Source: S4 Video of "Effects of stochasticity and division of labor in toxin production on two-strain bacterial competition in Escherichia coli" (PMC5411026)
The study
The authors mix a colicin E2 toxin-producing E. coli strain (C) with a toxin-sensitive strain (S) at about 1:100, place tiny droplets on agar and follow each mixed spot for about 48 h. A C cell that makes the toxin releases it by lysing; other C cells reproduce. The inducer mitomycin C (0 to 0.1 µg/ml) raises the fraction of producers.

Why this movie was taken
It is one of several example competitions on agar at 37°C, filmed with a zoom stereomicroscope in bright field plus fluorescence. S is shown in magenta (mCherry, expressed continuously) and C in green (YFP, made only when a cell expresses colicin). A spot starts with roughly 150 cells in a circle about 450 µm across. Experiments used four zoom levels, so magnification may change during the movie. The printed clock runs from 0 to 2910 min; no scale bar is visible in the first and last frames. The mitomycin C dose of this movie is not stated.

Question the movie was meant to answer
How do the areas occupied by the two strains change over time in this mixed spot?

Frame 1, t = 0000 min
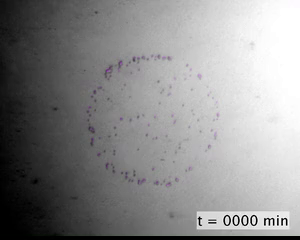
Two *E. coli* strains have just been set down together on nutrient agar, and they will compete for the same ground while one can poison the other. S cells only grow and divide, expressing mCherry all the time. C cells carry colicin E2, a DNase that, from other work, enters sensitive cells through the vitamin B12 receptor BtuB and cuts their DNA, while an immunity protein protects C. DNA damage, which mitomycin C promotes, triggers the SOS response and turns on the colicin operon in some C cells. These producers must lyse to release toxin, so they die while their non-producing sisters multiply. The experiment asks whether S fills the spot before enough toxin accumulates, or C clears space and expands.

At this point the founders are isolated cells or small clumps with open agar between them. Many lie along the circular rim, probably carried there as the droplet dried, and fewer are scattered inside. The mCherry signal marks S, most clearly at the rim. No YFP is visible, so there is no sign of colicin expression yet. At 1:100 only one or two C cells are expected among about 150; silent C cells lack YFP, and because many founders show little mCherry, C cannot be picked out.

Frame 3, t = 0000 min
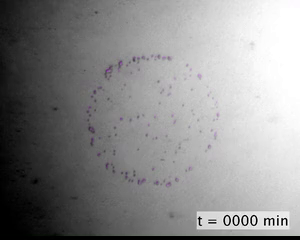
The two strains have not visibly changed: the clock still reads 0 min, so no biological time has passed and this is the same founding population. Each S founder keeps its place and its mCherry signal, the gaps between founders remain open, and no C cell shows YFP. The lack of growth, killing or colicin expression here therefore says nothing about how fast either strain is dividing or how strongly C is induced; it only fixes the starting layout. That layout will probably matter later, because the crowded rim should close into continuous growth sooner than the sparse interior, and the few C founders, wherever they sit, will determine which S neighbours first meet toxin.

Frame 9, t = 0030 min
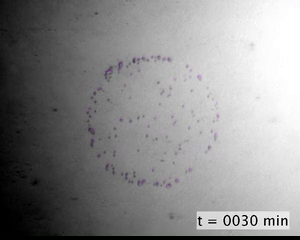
Both strains' founders are already starting to grow, slowly and without spreading: after 30 min the ground covered by dark cell material has increased by about 20%, because many small founders inside the circle and on the rim become slightly larger and darker. Specks of debris in the surrounding agar hardly change, so a focus shift is unlikely to explain it. The gaps along the rim and across the interior remain open, and the whole pattern has shifted slightly together, which is drift rather than cells moving.

Such a small gain fits cells that are elongating before or during a first division on slow medium, or that are leaving a short lag; single cells are not resolved, so I cannot tell which. It is well below what *E. coli* doubling every 20 to 30 min in rich medium would give.

Total mCherry in S has not risen yet, so mass seems to increase slightly before reporter does. No YFP is seen in C and no founder is visibly lost, but a single C cell expressing colicin would probably be too faint to detect here.

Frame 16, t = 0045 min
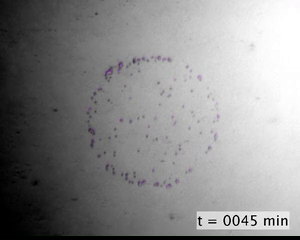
The founders keep adding mass slowly: by 45 min the dark cell area is about 30% above the start, with a further small rise in this quarter hour. The growth is shared by founders across the spot, small interior ones as well as rim clumps, and is not confined to a few favoured cells. Each founder still sits alone, so the gain comes from cells lengthening or from first divisions inside each founder, and the gaps between them stay open.

mCherry in the S clumps now begins to rise, by roughly a tenth over the whole spot. New protein synthesis or maturation of mCherry made earlier could both give this.

No YFP has appeared, although YFP needs time to mature and one cell's signal would be hard to see at this magnification. No S founder is visibly lost. The contest for space has not begun, because no founder yet touches its neighbours' ground except in the dense rim clumps.

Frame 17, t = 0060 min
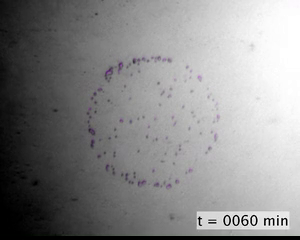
Nearly all founders have grown during the first hour, so this is a slow start rather than a long lag. The dark cell area is now about 45% above the start, and more than four in five founders are clearly darker and larger, while debris changes little. Spots of the same study in which S later fills large areas gain a similar 30 to 35% in their first hour, so nothing yet marks this population as damaged or doomed.

Each founder thickens and widens in place and none has reached across the open interior. Total mCherry has risen by about a quarter, as expected if S cells are making protein again.

No YFP is seen and no S founder is lost. In single-cell work, C cells could not produce and release colicin sooner than about 60 min after induction with mitomycin C (PMC4353708), so toxin has probably only now begun to be possible. A first lysing C cell would be too small and dim to pick out here.

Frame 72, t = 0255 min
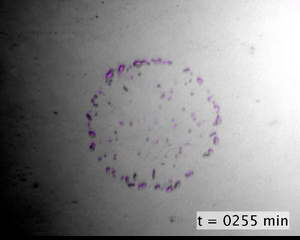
S stops growing one region after another, which is the main event of this interval and fits a toxin spreading from inside the spot. Founders near the centre reach their greatest darkness at about 100 min, those between centre and rim at about 140 min, and many on the rim only at 165 to 240 min. Small and middle-sized founders follow the same order, so founder size alone does not explain it. Until then nearly all had grown, and the total cell area had more than doubled; afterwards the interior founders stay separate and become paler.

mCherry keeps rising in the arrested S cells, so they still make or mature protein after growth has stopped. A DNase colicin would allow this, because it destroys the chromosome before existing messages and ribosomes are gone.

The timing suits colicin E2: other work finds release from about 60 min after mitomycin C induction (PMC4353708). In two spots of the same study S founders also stop early in one region while S elsewhere makes colonies. Uneven damage by mitomycin C itself remains possible. A few founders on or near the rim escape for now and stretch into rods; one just inside it is about 35 µm long. No YFP is seen, but in a spot where C won it appeared only at about 495 min, so its absence says little.

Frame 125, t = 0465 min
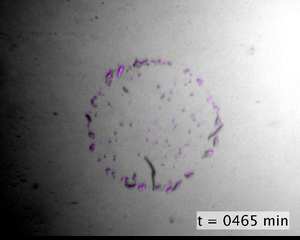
Only a few S-like founders at the edge still grow, while the interior stays arrested and pale, so the affected zone now includes nearly the whole spot. The rod near the rim lengthens from about 35 to 120 µm, taking roughly 75 min for its first doubling and slowing after about 390 min. A second founder, crossing the rim elsewhere, goes from about 27 to 75 µm. Total cell area rises only by a few percent and then levels off.

The first rod does not just extend: between 300 and 450 min it also becomes darker and somewhat broader along its middle. A single blocked cell would lengthen at constant thickness, so a narrow bundle or chain of cells is at least as likely as one filament. Thin rods of this kind also form in S beside the killed zone in other spots of this study, and there several later widen into colonies. Slowed division after DNA damage, through SOS and SulA, could still contribute, because septa are not resolved.

The longest rod carries only weak mCherry, so its strain is uncertain. mCherry in the rim clumps rises a little and reaches a plateau near 360 min, after most growth has ended. No YFP is seen, as expected if the one or two C founders lysed before they multiplied, although C is not identified anywhere.

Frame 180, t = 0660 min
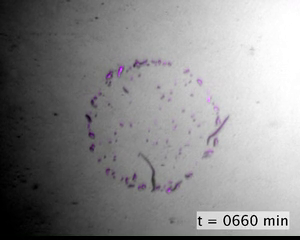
The last growing rods first extend further and then begin to fail, so growth in the spot is ending. The longest rod keeps lengthening slowly to about 150 µm at 615 min. From 630 min it pales quickly, and by 660 min it has lost about a third of its darkness, most of all toward its inner end, while neighbouring rim clumps keep theirs. That looks like loss of cell contents, or lysis of several cells within a bundle, rather than defocus.

Near its base, a dark elongated body on the rim loses about half its darkness between 480 and 495 min and leaves a shorter remnant that still carries mCherry. Loss this abrupt is most likely lysis, and the mCherry makes S the likelier strain, though overlap with a neighbour is possible.

The rod crossing the opposite rim grows from about 75 to 115 µm by 570 min and to about 125 µm by 660 min. It carries mCherry along its length, so it is S and still adding mass.

Death of poisoned S explains these losses well: a DNase leaves cells growing for a time without a usable chromosome. Unrepaired damage from mitomycin C would look alike. Neither strain gains appreciable area.

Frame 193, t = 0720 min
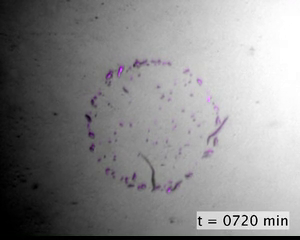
The last actively growing rod has now stalled, so almost no cell in the spot is visibly adding mass. The S rod crossing the rim gains no length in this hour. Its outer tip may even draw back by a few µm, although that is close to the limit of measurement, and its darkness falls by about a tenth. It keeps its outline and mCherry along its length, so its envelope is probably still holding most of its protein. I cannot tell arrest from death.

The longest rod keeps its length but continues to pale. It loses roughly a sixth of its remaining darkness, and close to a third in its inner part, mostly before 690 min. Its contents are therefore still being lost, more slowly than before 660 min.

The S rim clumps and small interior founders change little, and no clear YFP appears. Twelve hours in, neither strain has founded a spreading colony. In other spots of the same study S has filled much of the original circle by this time, so the failure here is not due to slow medium alone.

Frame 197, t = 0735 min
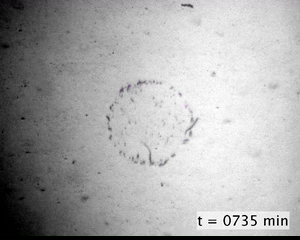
Neither strain visibly changes over these 15 minutes. The founder ring now looks smaller only because magnification drops to about two thirds. Scaled for that, the two long rods keep their lengths and bends to within measurement error, the rim clumps keep their spacing, and no clear loss of a founder can be made out. The population is therefore still stalled, though a quarter hour is too short to tell arrest from death.

mCherry appears to collapse in nearly all S cells at once, leaving a trace only in a few of the strongest rim clumps. Such simultaneous loss without lysis is most likely weaker fluorescence collection at lower zoom, not protein loss. C still shows no YFP, but faint colicin expression would now be even harder to detect.

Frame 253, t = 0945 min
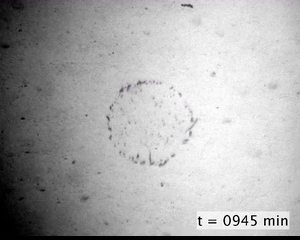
The two long rods lose most of their contents, so the stall has turned into cell failure. The S rod on the opposite rim pales first, losing about a third of its darkness between 735 and 840 min and little after that, until only a narrow streak is left. The inner half of the longest rod, already pale, fades steadily to a barely visible trace by 945 min, and its darker base loses about a third. Nearby rim clumps keep their contrast, so defocus is an unlikely cause.

The fading takes hours, unlike the abrupt loss of a rim body between 480 and 495 min. It probably reflects slow leakage and breakdown of dead cells, or lysis of one cell after another within bundles; thinning as water is lost is also possible.

A few S rim clumps keep weak mCherry, and the small interior founders pale slightly without spreading. Colicin E2 and unrepaired mitomycin C damage would both end this way, and nothing in these hours separates them. Neither strain gains ground, and the rods' small gain in area is being lost.

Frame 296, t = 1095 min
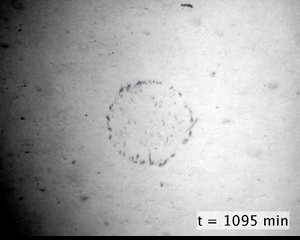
Neither strain visibly grows over these 150 minutes, so the spot is still stalled at just over 18 h. The S rod continues to lose contents: it keeps its length and bend but pales by nearly a fifth, steadily and mostly toward its ends, while the strongest rim clumps lose only a few percent. The longest rod's base loses about a tenth. What remains is probably emptied envelope and residual protein, which can stay on agar long after a cell dies.

A few S rim clumps keep weak mCherry, but this protein is stable, so its signal shows retained protein rather than living cells. The small founders also stay put, whether dead or arrested.

C shows no YFP. That does not clear colicin of S's death: if the few C founders made toxin and lysed early, no C cells would be left to glow. It does argue against a C colony, because in spots of the same study where C survives it is bright with YFP by now. With so little growth, the agar probably still holds nutrients, and even one recovering cell could later found a colony.

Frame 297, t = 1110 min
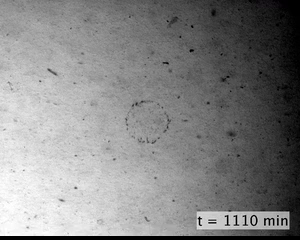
Neither strain visibly grows, dies or gains ground in these 15 minutes, so the spot remains stalled at 18.5 h. The founder ring only seems to shrink because magnification drops again, to about half. Allowing for that, the S and C founders keep the same circular layout: the dense rim clumps hold their spacing, open agar still separates them, and traces of the two failed rods remain at their old places on the rim. Neither strain has spread beyond the original droplet edge.

mCherry is no longer detectable even in the rim clumps that still held it. As at the previous zoom change, weaker light collection explains this better than every S cell losing its protein at once. C shows no YFP, but weak colicin expression could now be missed. Single cells and small interior founders are barely resolved, so a survivor resuming division would probably become visible only as a microcolony tens of µm wide, many generations after recovering.

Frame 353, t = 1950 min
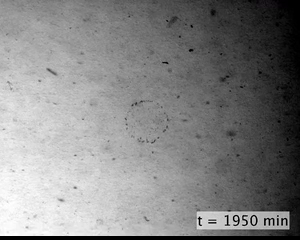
Neither strain recovers over these 14 hours, so the stall now looks like collapse of the whole population. The S and C founders still mark the same circle, open agar separates the rim clumps, and no microcolony appears inside or beyond the rim. A survivor dividing every 75 min, the longest rod's early doubling time, could have made about 2,000 cells, a patch some tens of µm wide that should be visible even at this zoom. A late or very slow one could still be hidden.

The two failed rods lose roughly half of their remaining darkness, and the side of the rim with small founders fades too, while the densest clumps lose only about a tenth. This is probably dead envelopes breaking down or drying.

C gains no ground from S's failure, although open agar and nutrients should favour any surviving C cell, which is immune to its own toxin. The likeliest account is that the very few C founders all made toxin, or nearly all, and died releasing it. A study with the same design explains extinction in this way (PMC7055308). Mitomycin C damage may have helped, but the movie cannot separate the two.

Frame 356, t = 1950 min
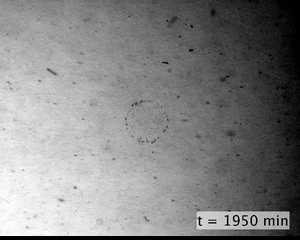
Neither strain has changed, because the clock still reads 1950 min and no biological time has passed. The S and C founders hold the same circle, with the same clumps along the rim, the same open agar between them and no microcolony inside or outside. This adds no evidence for or against a survivor, and the unchanged spot should not be counted as further proof of death.

The state at 32.5 h therefore stands as before: S has not converted its roughly 100-fold head start into territory, and C has not expanded into the open agar. Early toxin release by the few C founders, which killed S and used up C itself, remains my favoured explanation, but the releasing cells were never seen and the mitomycin C dose is unknown. A late-growing colony in the remaining 16 h would show that some cells were only arrested; continued stillness would favour extinction.

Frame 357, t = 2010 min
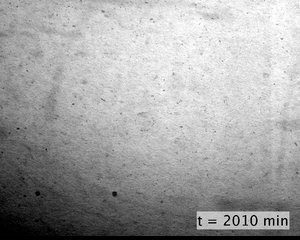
Neither S nor C visibly gains or loses ground in this hour, so at 33.5 h the spot remains stalled. The founder circle appears shrunken and fainter because magnification falls again, to a bit over 40% of its previous value. Corrected for that, the circle is still about 450 µm across, with its denser upper arc and lower clumps in place. The paler rim reflects lost resolution and changed lighting, and is not evidence of new lysis.

The wider view also shows S and C have no expanding front beyond the droplet edge. Two round dark bodies, each roughly 120 µm wide, lie almost 2 mm or more away, in agar that was out of view before. They could be debris, bubbles or stray colonies, so I do not count them as either strain's growth.

No YFP or mCherry is detectable, which says little at this zoom. A recovering survivor would now probably need to build a patch of about 50 µm to be noticed, so extinction remains likely but unproven.

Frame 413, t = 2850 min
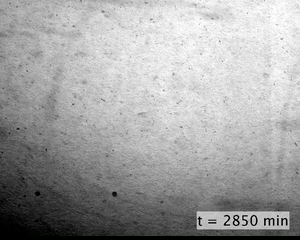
The S and C founders are slowly losing part of their physical remains. Over these 14 hours at constant magnification, the lower clumps lose roughly a quarter of their contrast and the arc on one side more than a third, whereas the dense upper arc does not change. The circle can still be traced at 2850 min from its upper streak and faint lower and side clumps. Across the surrounding agar, specks as a whole keep their contrast, but some near the ring fade slightly too, so part of the loss may be optical. Probably the thinner founders' envelopes and residual protein are breaking down or flattening as the agar dries. Dehydration of intact, dormant cells could look similar.

No microcolony replaces the ring. About 11 doublings at the early 75 min pace would fit into this interval, so extinction of both strains is now the strongest reading: S probably killed by early colicin, C used up by lysis. The two distant round bodies do not enlarge either, so actively growing stray colonies are unlikely. Neither strain holds measurable territory.

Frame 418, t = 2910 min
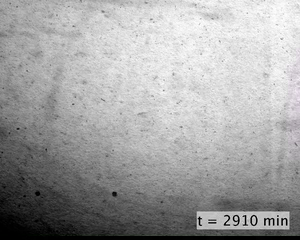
Neither S nor C recovers in this last hour, so the competition ends at 48.5 h without a winner. The founders' remains are essentially unchanged: the dense upper arc is still the clearest part, with faint lower and side clumps, and no microcolony rises around them. Neither strain therefore holds measurable territory: the area gained by the early founders and rods was partly lost again, and S's roughly 100-fold head start was never turned into colony growth.

A faint, diffuse mCherry-channel haze appears at the far edge of the field, probably 3 mm or more from the founders. It has no visible colony beneath it and no link to the spot, so it is not a surviving S front. It could be glow from an S colony beyond the view or simply uneven background.

Extinction of both strains remains the best reading, probably because early colicin stopped S and the few C cells died releasing it. A few dormant survivors cannot be excluded, and because no lysing C cell or YFP was seen, this cause stays inferred.

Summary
C kills S with colicin E2, a DNase, but the C cells that make it release it by lysing, so C gains only if non-producing sisters survive to grow. Here neither strain did. Nearly all founders grew slowly from the start, by about 45% in area in the first hour and more than twofold by 165 min. Growth then stopped in an ordered way: near the centre at about 100 min, farther out at about 140 min and on much of the rim at 165-240 min, while mCherry kept rising. A few rim founders stretched into rods; the longest reached about 150 µm at 615 min. It may be a narrow bundle of cells rather than one filament. A dark rim body lost half its darkness between 480 and 495 min, probably by lysis. The long rods paled, one from 630 min and the other mainly between 735 and 840 min. No microcolony formed by 2910 min, and the founder ring faded only partly. No YFP was seen.

The best explanation is early colicin that stopped S, with the very few C cells lost by lysis. Other work reports release from about 60 min after mitomycin C induction (PMC4353708) and explains extinction in this way (PMC7055308). Damage from mitomycin C itself may have contributed, and the dose is unknown.

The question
Both strains together covered about 0.9 × 10⁴ µm² at the start, an overestimate because of optical blur, and peaked near 2.2 × 10⁴ µm² at about 465 min. That is below the 2.4 × 10⁴ µm² which a related study uses to define extinction (PMC7055308). The area then shrank slightly by 720 min, and no colony appeared by 1950 or 2910 min. S's gain was small and brief; C's cannot be measured, because silent C cells lack YFP. In a spot of the same study where C won, YFP became visible only at about 495 min, and where the strains coexisted at about 705 min, so one or two early producers would be missed here. Extinction is the clear outcome. Its cause is inferred, and a few dormant survivors cannot be excluded.

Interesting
1. Growth stopped from the inside outward. This could be colicin spreading from a C founder inside the spot, or rim cells being less exposed. I am confident of the order, which holds for small and middle-sized founders, but less of its cause. Spots of S alone on the same mitomycin C dose would test it: if toxin is the cause, S should keep growing there.

2. Arrested S cells went on gaining mCherry for hours after growth stopped, until about 360 min. Poisoned S in a sibling spot behaves alike. Protein synthesis may outlast chromosome damage, or mCherry made earlier may mature. I am fairly sure of the rise; blocking translation would separate the two.

3. One rim body collapsed within 15 min, whereas the long rods faded over hours. This could mean rapid lysis against slow leakage, or one cell against many cells lysing in turn within a bundle. I am moderately sure of the time courses, but not of the mechanism. A membrane stain with propidium iodide at higher magnification would show it.

